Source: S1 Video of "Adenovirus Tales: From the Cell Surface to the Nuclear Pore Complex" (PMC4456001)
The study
A short review of how adenoviruses enter cells and move inside them, comparing human adenovirus type 5 in epithelial cells with canine adenovirus type 2 (CAV-2) in neurons. CAV-2 is also used as a gene-transfer vector for neurons.

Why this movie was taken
It illustrates the assay used to record the directionality and speed of CAV-2 in axons. Mouse dorsal root ganglion (DRG) neurons were grown in a microfluidic chamber whose microgrooves (5 µm wide, 500 µm long) separate cell bodies (left) from axon termini (right). Medium flows from left to right, which prevents particles from diffusing along the groove. CAV-2 covalently labelled with the fluorophore Cy3 (red puncta) was added to the axonal compartment for 90 min before filming. Single panel, red channel only, showing axons in the middle of a microgroove; axons themselves carry no stated marker. One frame per second for 100 s (100 frames). No clock or scale bar is printed; the thin green line at the right edge is not explained.

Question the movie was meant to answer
Do the labelled CAV-2 particles move within the axons, and if so in which direction, how fast and how steadily?

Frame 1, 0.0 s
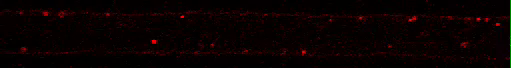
DRG sensory axons cross this microgroove between their cell bodies, off to the left, and their termini, off to the right, where Cy3-labelled CAV-2 was added 90 minutes ago. Other work shows that CAV-2 binds the receptor CAR on the axon surface, is taken up, and travels inside endocytic carriers that are not acidic (PMC2677547). Axonal microtubules point their plus ends toward the terminus, so dynein carries such cargo toward the soma and kinesins carry it back outward. The movie tests which of these motors dominates, how fast the carriers go and how often they pause.

Virus has already reached mid-axon: some fifteen to twenty discrete Cy3 puncta are scattered along the whole visible stretch. Because medium flows toward the termini, diffusion up the groove is an unlikely source, and carriage within axons is the better explanation. Many puncta lie along the two groove edges, where axons probably run, although the faint lines there could partly be wall signal, since the axons are unmarked. The puncta differ in brightness; the brighter ones may be carriers holding several virions, but Cy3 reports capsids, not the carrier membrane. One still frame cannot separate moving cargo from paused or stuck virus.

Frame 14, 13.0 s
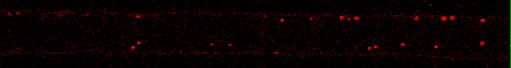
Dynein-type transport now looks dominant: most moving CAV-2 carriers run toward the cell bodies, against the medium flow, which rules out drift. One carrier on the upper axon path runs somaward without a visible stop for almost the whole 13 seconds. If the two faint edge lines are the walls of the 5 µm groove, it covers roughly 25 µm between 1 and 13 s, about 2 µm/s. In motor neuron axons, CAV-2 retrograde speeds peaked at 0.6 and 1.3 µm/s (PMC2677547), so this is a fast run.

Other runs are less uniform. A carrier near the lower edge quickly leaves toward the soma, whereas another close by stays put throughout, and two reaching the same lower path slow and stall by 13 s. Such pauses probably reflect motor detachment, tethering or obstacles; immobile puncta could also be virus still on the surface. Near the terminus side, two puncta overlap and then separate, most simply one carrier catching up with another. Fresh carriers keep arriving from the termini. Outward motion is limited to short creeps on the terminus side of the upper path: one carrier edges about 1.5 µm outward between 2 and 6 s, then apparently turns somaward, and another shifts about 1 µm and parks. I see no sustained anterograde run, so kinesin contributes little here so far.

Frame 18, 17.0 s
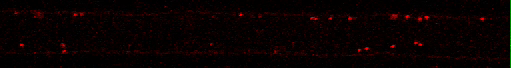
Dynein-type transport still dominates, but the carriers are not locked into one direction. Near the lower edge, two closely spaced puncta travel somaward together at about 2 µm/s, again assuming a 5 µm groove, either in neighbouring axons or along one track. On the upper path, a punctum stays parked until a second catches up at 15 s; both then run somaward and separate by 17 s. Bound motors could have re-engaged by chance, or contact might have helped, but one encounter cannot tell.

The first probable kinesin-driven run also appears: at the soma-side end of the lower path, a punctum enters at 14 s, moves 2–3 µm toward the termini and stops by 16–17 s. Flow points the same way, but stopping suggests attached cargo rather than free virus. One stalled carrier farther along probably steps outward, then reverses. Together with the earlier short creeps, this suggests some carriers hold both motor types; in motor neuron axons, dynein and kinesin-1 were both found on CAV-2, although bidirectional movement by dynein alone was not excluded (PMC2677547). Another lower-path punctum remains immobile throughout.

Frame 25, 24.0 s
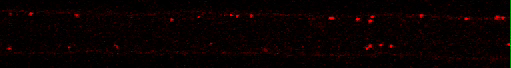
Opposing motor activity now shows clearly, yet dynein-type runs still carry most CAV-2 toward the soma. Several upper-path carriers cover about 8–10 µm somaward in 7 s (roughly 1.1–1.5 µm/s, assuming the 5 µm groove). Meanwhile one carrier there creeps about 2.5 µm toward the termini, while two somaward carriers pass it. It sits slightly to one side of their line, so it probably uses another microtubule or a neighbouring axon.

The lower-path pair seen travelling together splits at 18 s: one punctum keeps going somaward, while the other stalls for about two seconds and then resumes. They are therefore separate cargoes. Farther toward the termini, a second pair that had left a stalled lower-path group also parts: one runs on somaward, while the other apparently turns back between 19 and 20 s, jumping about 2 µm outward. At the soma-side end, the punctum that had run outward probably returns and leaves somaward. Brief outward excursions within net retrograde travel fit carriers holding both motor types, though the motors are unseen. Puncta parked throughout may be tethered carriers or surface-bound virus.

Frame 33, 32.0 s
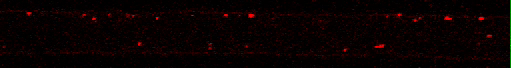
Single carriers now both reverse and change speed, which fits dynein and kinesin activity being adjusted on each cargo. The upper-path carrier creeping outward beside the main line keeps going: about 5–6 µm in 8 s (assuming the 5 µm groove), with a near halt around 26–28 s, past a stalled neighbour at 30 s, to a stop at 32 s. With its earlier creep that makes roughly 8–9 µm outward since 16 s. Its stop-start progress argues against drift with the flow and suggests probable kinesin transport. Nearer the soma, another upper-path carrier edges just under 1 µm outward by 25 s, turns round, runs about 10 µm somaward in 4 s (roughly 2.6 µm/s), then stalls from 29 s.

Dynein-type runs remain commoner and faster. On the lower path, virus arriving from the termini covers about 13 µm at about 2 µm/s and apparently joins a paused cluster, while other members leave somaward. One carrier stops for about a second or two beside a parked punctum, then continues alone. Shared stopping places hint at local obstacles or tethering sites, though overlapping axons could look the same.

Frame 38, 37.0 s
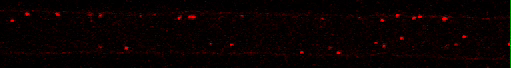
Dynein-type transport is now almost unopposed, and I see no sustained run toward the termini. The upper-path carrier that had crept outward beside the main line stays parked until 35 s; a similar punctum then appears on its line about 4 µm nearer the soma, so it probably jumped back within a second. Near the soma-side end, one stalled carrier rocks about half a micrometre either way while another passes it toward the soma at about 2 µm/s (again assuming a 5 µm groove).

On the lower path, CAV-2 is released from stopping sites one carrier at a time. Two overlapping puncta separate at 33 s; one runs about 10 µm somaward, the other stays, and a second carrier apparently leaves the same spot after 35 s. This fits individual motors re-engaging rather than a shared block being lifted.

On the upper path, a parked punctum again sets off somaward as a brighter one reaches it at 34 s. A second such encounter makes contact-aided restart more plausible, but chance remains possible. Three others travel in file at about 0.9 µm/s. A carrier between the groove edges reaches about 3 µm/s, then appears as two puncta and slows, so speed varies within a single run.

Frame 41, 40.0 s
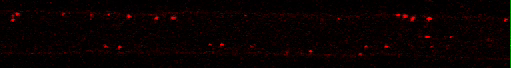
Dynein-type runs still carry most CAV-2 somaward, and neighbouring cargoes set their own pace. Between the groove edges, two carriers follow one line at about 1.5 and 2.9 µm/s (assuming the 5 µm groove), the rear one steadily closing in; shared axon conditions therefore do not fix speed, and motor number or engagement may differ. Nearby, two others pass a parked punctum in turn and slant toward the lower edge along the same course, probably an axon crossing the groove.

On the upper path, a bright, elongated punctum resolves into two. With an adjacent carrier, they leave somaward in succession, the leader covering about 6 µm in 3 s. Brightness can therefore reflect overlapping cargoes as well as several virions in one.

Opposing motion returns: a lower-path carrier runs 1.7 µm somaward, then probably steps 0.9 µm back. The upper-path carrier on the offset line turns outward again, covering almost 4 µm in 3 s and slowing from about 2 to 0.5 µm/s as it comes alongside a stalled group. Its separate line makes its identity fairly secure until it reaches that crowd.

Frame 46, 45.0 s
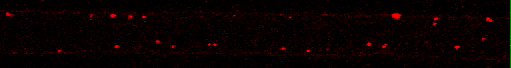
Dynein-type runs still predominate, but kinesin activity shows more clearly: from 42 s, two puncta leave the crowded upper-path group toward the termini, each covering about 2–3 µm (assuming the 5 µm groove). One, on the main line, halts at 44 s; the other, probably the offset-line carrier that had run outward into this crowd, keeps going past it. Meanwhile two brighter neighbours converge and overlap on the soma side.

Between the groove edges, the faster carrier catches its predecessor by 42 s without slowing; both then run on to the lower path, the faster covering about 10 µm in 4 s. A parked punctum there shifts about 1 µm somaward as they pass, and something reappears near its old position, though identities blur.

Contact-aided restart now looks less likely to be general. On the upper path, a bright carrier apparently passes a parked punctum that stays put, and on the lower path others run past two parked cargoes. One parked carrier instead departs somaward with no visible encounter, consistent with spontaneous motor re-engagement.

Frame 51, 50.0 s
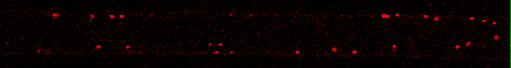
Motors of both directions now work at once on the terminus side of the upper path, though dynein-type transport still carries most CAV-2. The offset-line carrier that left the crowd makes the clearest outward run so far, about 7–8 µm from 45 to 50 s (assuming the 5 µm groove), slowing from nearly 3 to 0.4 µm/s. That deceleration under constant flow, past neighbours that stay parked, favours kinesin over drift. A somaward carrier meets a second, slowly outward-moving one at 49 s; the two overlap, then one continues somaward while the other remains, so meeting need not reverse either.

The lower path has the steadiest run: one carrier covers about 13 µm at 2.6 µm/s, passing a cargo that creeps outward. Nearer the soma, a parked punctum sits about 1.3 µm farther outward once a fast carrier has run over it at 49 s.

On the upper path, a bright carrier crosses a parked punctum without dislodging it, further weakening contact-aided restart. The large bright spot stalls, then resolves at 49 s: its brighter part moves slowly somaward, leaving a dimmer punctum exactly where one had been parked before the bright cargo arrived. The spot was therefore most likely overlapping carriers, and division of one carrier is not needed to explain it.

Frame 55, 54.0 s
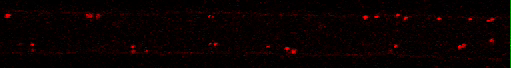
Dynein-type transport still dominates, and its fastest runs are on the lower path. Two dim carriers there follow each other somaward for about 11 µm in 4 s (near 2.7 µm/s, assuming the 5 µm groove), passing two nearby puncta that barely move. A bright punctum resolves into two unequal cargoes: one starts near 3 µm/s and slows to about 0.5, while the other is caught up by a rear carrier and they continue as a pair. Proximity therefore sometimes, but not always, matches cargo speeds.

On the upper path, the bright spot that pulled away at 49 s itself proves double: the brighter carrier leaves first, and the dimmer one holds for about two seconds before following, so they move as separate cargoes. The punctum they left behind stays parked throughout.

Opposing motors stay active toward the termini. One carrier moves about 1.3 µm somaward, then nearly as far back. The offset-line carrier continues outward at about 1 µm/s and leaves the view toward the termini after 52 s, completing roughly 15 µm outward since 37 s. Since neighbours stay parked in the same flow, motor-driven transport explains this better than drift.

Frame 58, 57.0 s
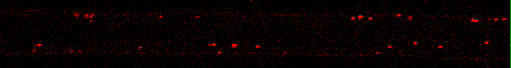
Dynein-type transport still prevails, and the new point is how often paired carriers leave at different speeds. A dim upper-path pair separates: one punctum runs about 6 µm somaward in 3 s, while the other creeps about 1.5 µm (assuming the 5 µm groove). On the lower path, two bright carriers overlap at 55 s and separate again; most simply the rear, brighter one overtakes, near 2.5 µm/s against 1.2. A doublet closer to the termini also breaks up, and both members run somaward, though their order after separation is unclear.

Restart again needs no visible contact: an upper-path carrier parked until 55 s sets off alone, reaching about 2 µm/s. Nearby, another passes a parked punctum without moving it.

Probable kinesin activity stays minor. Near the terminus side of the upper path, a double punctum parts in opposite directions, the outward member slowly. Near the soma side of the lower path, one carrier edges about 1 µm outward and stops while its neighbour stays put, which argues against drift.

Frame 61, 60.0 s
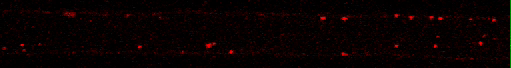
Dynein-type transport still moves most CAV-2, with some of these runs smooth and others broken. On the upper path, a dim carrier advances somaward at a steady 1.4 µm/s (assuming the 5 µm groove). Of three puncta farther toward the termini, the rear one catches the middle one at 58 s; by 60 s the group is two puncta, one still running and the other nearly stopped, though overlap obscures which is which. A bright doublet there resolves into two cargoes, both continuing somaward.

On the lower path, a bright carrier slows from about 1.5 to 0.7 µm/s as it reaches a parked doublet and merges with it in the image, while two nearby carriers continue somaward. This fits local tethering or crowding, but chance slowing is possible. Two others have tracks too ambiguous for speeds.

Outward motion involves few cargoes. Near the soma side of the upper path, a punctum parked for many seconds leaves its place after 57 s and probably moves nearly 2 µm toward the termini by 60 s, dimming as it goes. Another upper-path carrier only shifts about 0.5 µm somaward and returns, close to jitter, while its neighbour stays parked.

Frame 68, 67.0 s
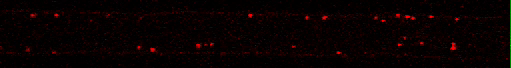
Dynein-type transport now produces the fastest sustained run so far. The bright carrier, or one of similar brightness, that slowed and merged with the parked lower-path doublet at 60 s breaks free, covering about 21 µm somaward in 6 s (3.6 µm/s, assuming the 5 µm groove). The doublet stays behind, so the stop was brief and their association did not last. The runner overtakes a dimmer carrier going about 2.3 µm/s and passes a parked punctum without moving it. On the upper path, another carrier passes a stalled group at about 3.4 µm/s, so parked cargo does not block the route.

The bright upper-path pair near the soma side also separates: one runs and pauses, while the other holds until 65 s before restarting, after a dim carrier had already passed it.

Kinesin-like motion stays brief. A lower-path carrier creeps somaward, then probably jumps about 1.2 µm outward at 67 s. Toward the termini, newly arrived carriers bunch into one elongated spot, probably overlapping cargoes rather than fusion.

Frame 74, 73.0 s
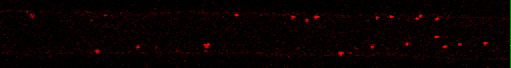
Dynein-type transport still carries most CAV-2 somaward, and the elongated terminus-side spot now breaks up, supporting overlapping cargoes rather than fusion. One of its members pauses briefly, then runs somaward at about 1.1 µm/s (assuming the 5 µm groove); another holds until 71 s, then edges about 0.8 µm outward. New arrivals behind them also differ: one slows from 2.7 to 1.5 µm/s, another speeds up and a third stops.

Small outward movements, probably involving kinesin, occur beside other cargo. On the lower path, a bright punctum creeps about 1.2 µm outward until it overlaps two neighbours, then stalls. On the upper path, a somaward carrier nears a parked punctum at 70 s and later backs about half a micrometre, while the parked one sets off slowly somaward. Contact might help, but the bright lower-path runner passes a parked punctum without moving it.

Fast upper-path carriers reach a stalled spot, from which two puncta later emerge; overlap hides their identities.

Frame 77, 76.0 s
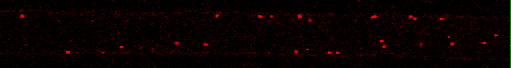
Dynein-type transport still carries nearly all CAV-2 somaward, and stopped carriers are restarting gradually. On the lower path, the bright doublet resolves into two: one stays parked while the other speeds up from about 0.4 to 2.3 µm/s (assuming the 5 µm groove), which could mean more motors engaging or drag easing. Toward the termini, another bright punctum also proves double; one member runs at 1.9 µm/s, while the other probably holds until 75 s before moving. A nearer-soma carrier does the opposite, running at 1 µm/s and then stopping.

Between the groove edges, a carrier moving at 2.3 µm/s passes a parked one that had already started somaward with about 1 µm still separating them. That restart therefore needed no visible contact.

Brief, probable kinesin-driven steps persist. As an upper-path carrier overtakes a parked punctum, the latter shifts about 0.5 µm outward. Nearer the termini, another upper-path carrier creeps somaward, then apparently steps 1 µm outward, though crowding leaves its identity uncertain.

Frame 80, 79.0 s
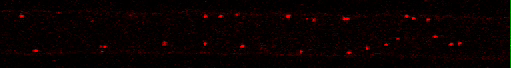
Dynein-type transport still drives nearly all sustained CAV-2 movement, and a shared axon route still does not set one common pace. Along the line crossing to the lower edge, a steady carrier covers about 7.5 µm at 2.5 µm/s (assuming the 5 µm groove), and two dim ones ahead run somaward as the rear one closes the gap. Farther along, two bright carriers draw together; one continues, while the other stalls from about 78 s.

On the upper path, two carriers speed up and slow nearly in step, from below 1 to above 2 µm/s, keeping about 1.5–2 µm apart. Shared local conditions or coincidence could explain this. Another double spot opens and closes again while running at about 1.1 µm/s, so its cargoes stay separable. Their neighbour slows to a halt.

Probable kinesin activity stays small: near the termini, one punctum shifts about 0.5 µm outward before an approaching carrier makes identities uncertain. On the lower path, one carrier pauses then restarts, while another remains parked throughout.

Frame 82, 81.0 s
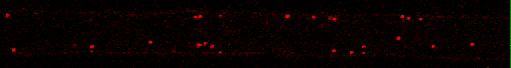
Dynein-type transport still carries most CAV-2 somaward, and carriers again start and stop independently. On the lower path, a bright carrier runs at about 2.7 µm/s (assuming the 5 µm groove) past a punctum that stays parked, while one nearer the soma brakes from 1.5 to about 0.25 µm/s in open space, so no visible cargo explains its slowing. On the upper path near the soma, another speeds up from 0.3 to 1.4 µm/s, consistent with more motors engaging. Farther along, a rear carrier catches its neighbour at 80 s, and the two are distinct again by 81 s, about 0.6 µm apart.

Kinesin probably acts briefly too. Midway along the upper path, at least one punctum appears to shift 1 µm or more outward, meeting a somaward doublet; one carrier then leaves somaward while two stay behind. Near the termini, a lower-path carrier probably jumps 2 µm outward, then returns slowly. A new arrival or crowding could mimic either event.

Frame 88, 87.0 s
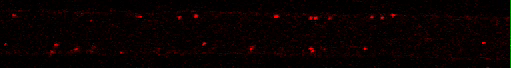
Dynein-type transport still moves most CAV-2, but the terminus side shows the clearest reversal in some time. A lower-path carrier creeps somaward until 85 s, then probably runs about 3 µm outward by 87 s (assuming the 5 µm groove). A newly arrived carrier could mimic this, though it would first have to enter unusually fast. A neighbour meanwhile passes somaward, accelerating from about 2 to nearly 4 µm/s. Opposite directions in the same flow favour kinesin over drift.

Stopping sites again release carriers one by one. On the upper path, a dim punctum leaves a parked one and speeds up to about 2.5 µm/s; a second departs the same spot after 86 s, while the bright one stays. Farther along, a bright carrier parked until 85 s restarts without visible contact.

Parking remains local to each cargo: the lower-path punctum left behind when the doublet resolved near 75 s still holds still, while a dim carrier runs past just beside it at about 2 µm/s.

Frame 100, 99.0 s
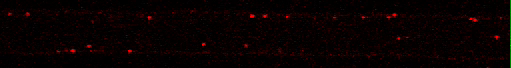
Dynein-type transport still dominates as the recording ends, and fresh CAV-2 keeps entering from the termini, including a close pair covering about 3 µm in the last two seconds (assuming the 5 µm groove). On the lower path, a bright carrier probably runs somaward throughout, about 23 µm at 1.9 µm/s, passing two parked puncta without moving them; one of these has now held still since about 75 s.

The upper path shows slower, uneven transport. Two adjacent carriers overlap at 91 s and separate by 93 s; one then leads at about 0.8 µm/s while the other briefly holds, then creeps, widening their gap to nearly 3 µm. Nearer the soma, another averages 1.6 µm/s despite slowing around 93–95 s.

Near the termini, a punctum standing where the lower-path carrier had ended its outward run probably shifts 2 µm farther outward by 93 s and parks, though a new arrival could mimic this. Overall, mid-axon transport is strongly somaward but intermittent. Probable kinesin-driven movement is mostly brief, apart from the one offset-line carrier that travelled outward to the edge of the view. Arrival at the soma lies outside this view.

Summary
CAV-2 taken up at axon termini rides inside axons as cargo of microtubule motors. Other work places it in nonacidic endocytic carriers; in motor neuron axons, blocking either dynein or kinesin-1 reduced its transport, and 87% of motile virions moved toward the soma (PMC2677547). Here only the Cy3-labelled capsids are visible. Virus was already in mid-axon at 0 s, and fresh puncta kept entering from the termini until 99 s. By 13 s, somaward runs against the medium flow clearly dominated. Typical runs went at about 1–3 µm/s, with a sustained run of about 3.6 µm/s over some 21 µm among the fastest (60–67 s), all assuming the faint edge lines mark the 5 µm groove.

Runs were often broken by stops lasting a second to tens of seconds. Carriers paused, restarted singly and passed parked neighbours. Most outward excursions were of a few micrometres (14–17, 42–44, 57–60 and 85–87 s). The main exception was probably one carrier on a line just beside the upper path: it crept 8–9 µm outward from 16 to 32 s, parked, jumped back about 4 µm near 36 s, then ran some 15 µm outward until it left toward the termini at 52 s. This pattern fits motors of both directions acting on individual cargoes, with dynein prevailing. Soma arrival lay out of view.

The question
The particles do move within axons, predominantly toward the cell bodies. Of roughly 80–90 puncta that could be followed for several seconds, about three-quarters moved more than 2 µm net somaward and only two to five as far outward; near 90% of appreciable one-second movements were somaward. Drift cannot explain this, since it opposes the flow. Speed is answered partly: somaward movements had a median near 1.3 µm/s and seldom exceeded 3, but these values rest on an assumed groove width, and crowding at one frame per second breaks some tracks. Steadiness: nearly half of the followed one-second intervals showed little movement (0.5 µm/s or less). Some carriers run smoothly (0–13, 45–50, 87–99 s), many pause, and a few probably reverse (24–25, 35–37, 85–87 s). Unmarked axons, unlabelled motors and possible surface-bound virus leave the mechanism inferred, not shown.

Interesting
1. Parked cargo rarely blocks or recruits passing cargo. Restarts at 15 and 34 s suggested help by contact, but later passages (45–50, 60–67 s) and solitary restarts (55, 85 s) argue against a general effect. Separate microtubules or axons could explain this. Confidence: moderate. Test: compare restart rates with and without encounters, with axons labelled.

2. Carriers differ persistently: those on one apparent path run at different speeds and brake in open space (37–40, 73–81 s), while one carrier went mainly outward for half a minute as neighbours ran somaward. Motor number or regulation may vary per carrier. Confidence: good for the variation, moderate for that carrier's identity through crowding, low for the cause. Test: faster imaging with labelled dynein and kinesin-1, or partial inhibition of either.

3. Bright puncta often resolve into separately moving ones (49–54, 73–76 s). Most were probably overlapping carriers; at 49 s the punctum left behind lay exactly where one had been parked beforehand. Division of one carrier remains possible elsewhere; this matters when counting virions by brightness. Confidence: good for separation, low for division. Test: two-colour virus plus a membrane label at higher resolution.

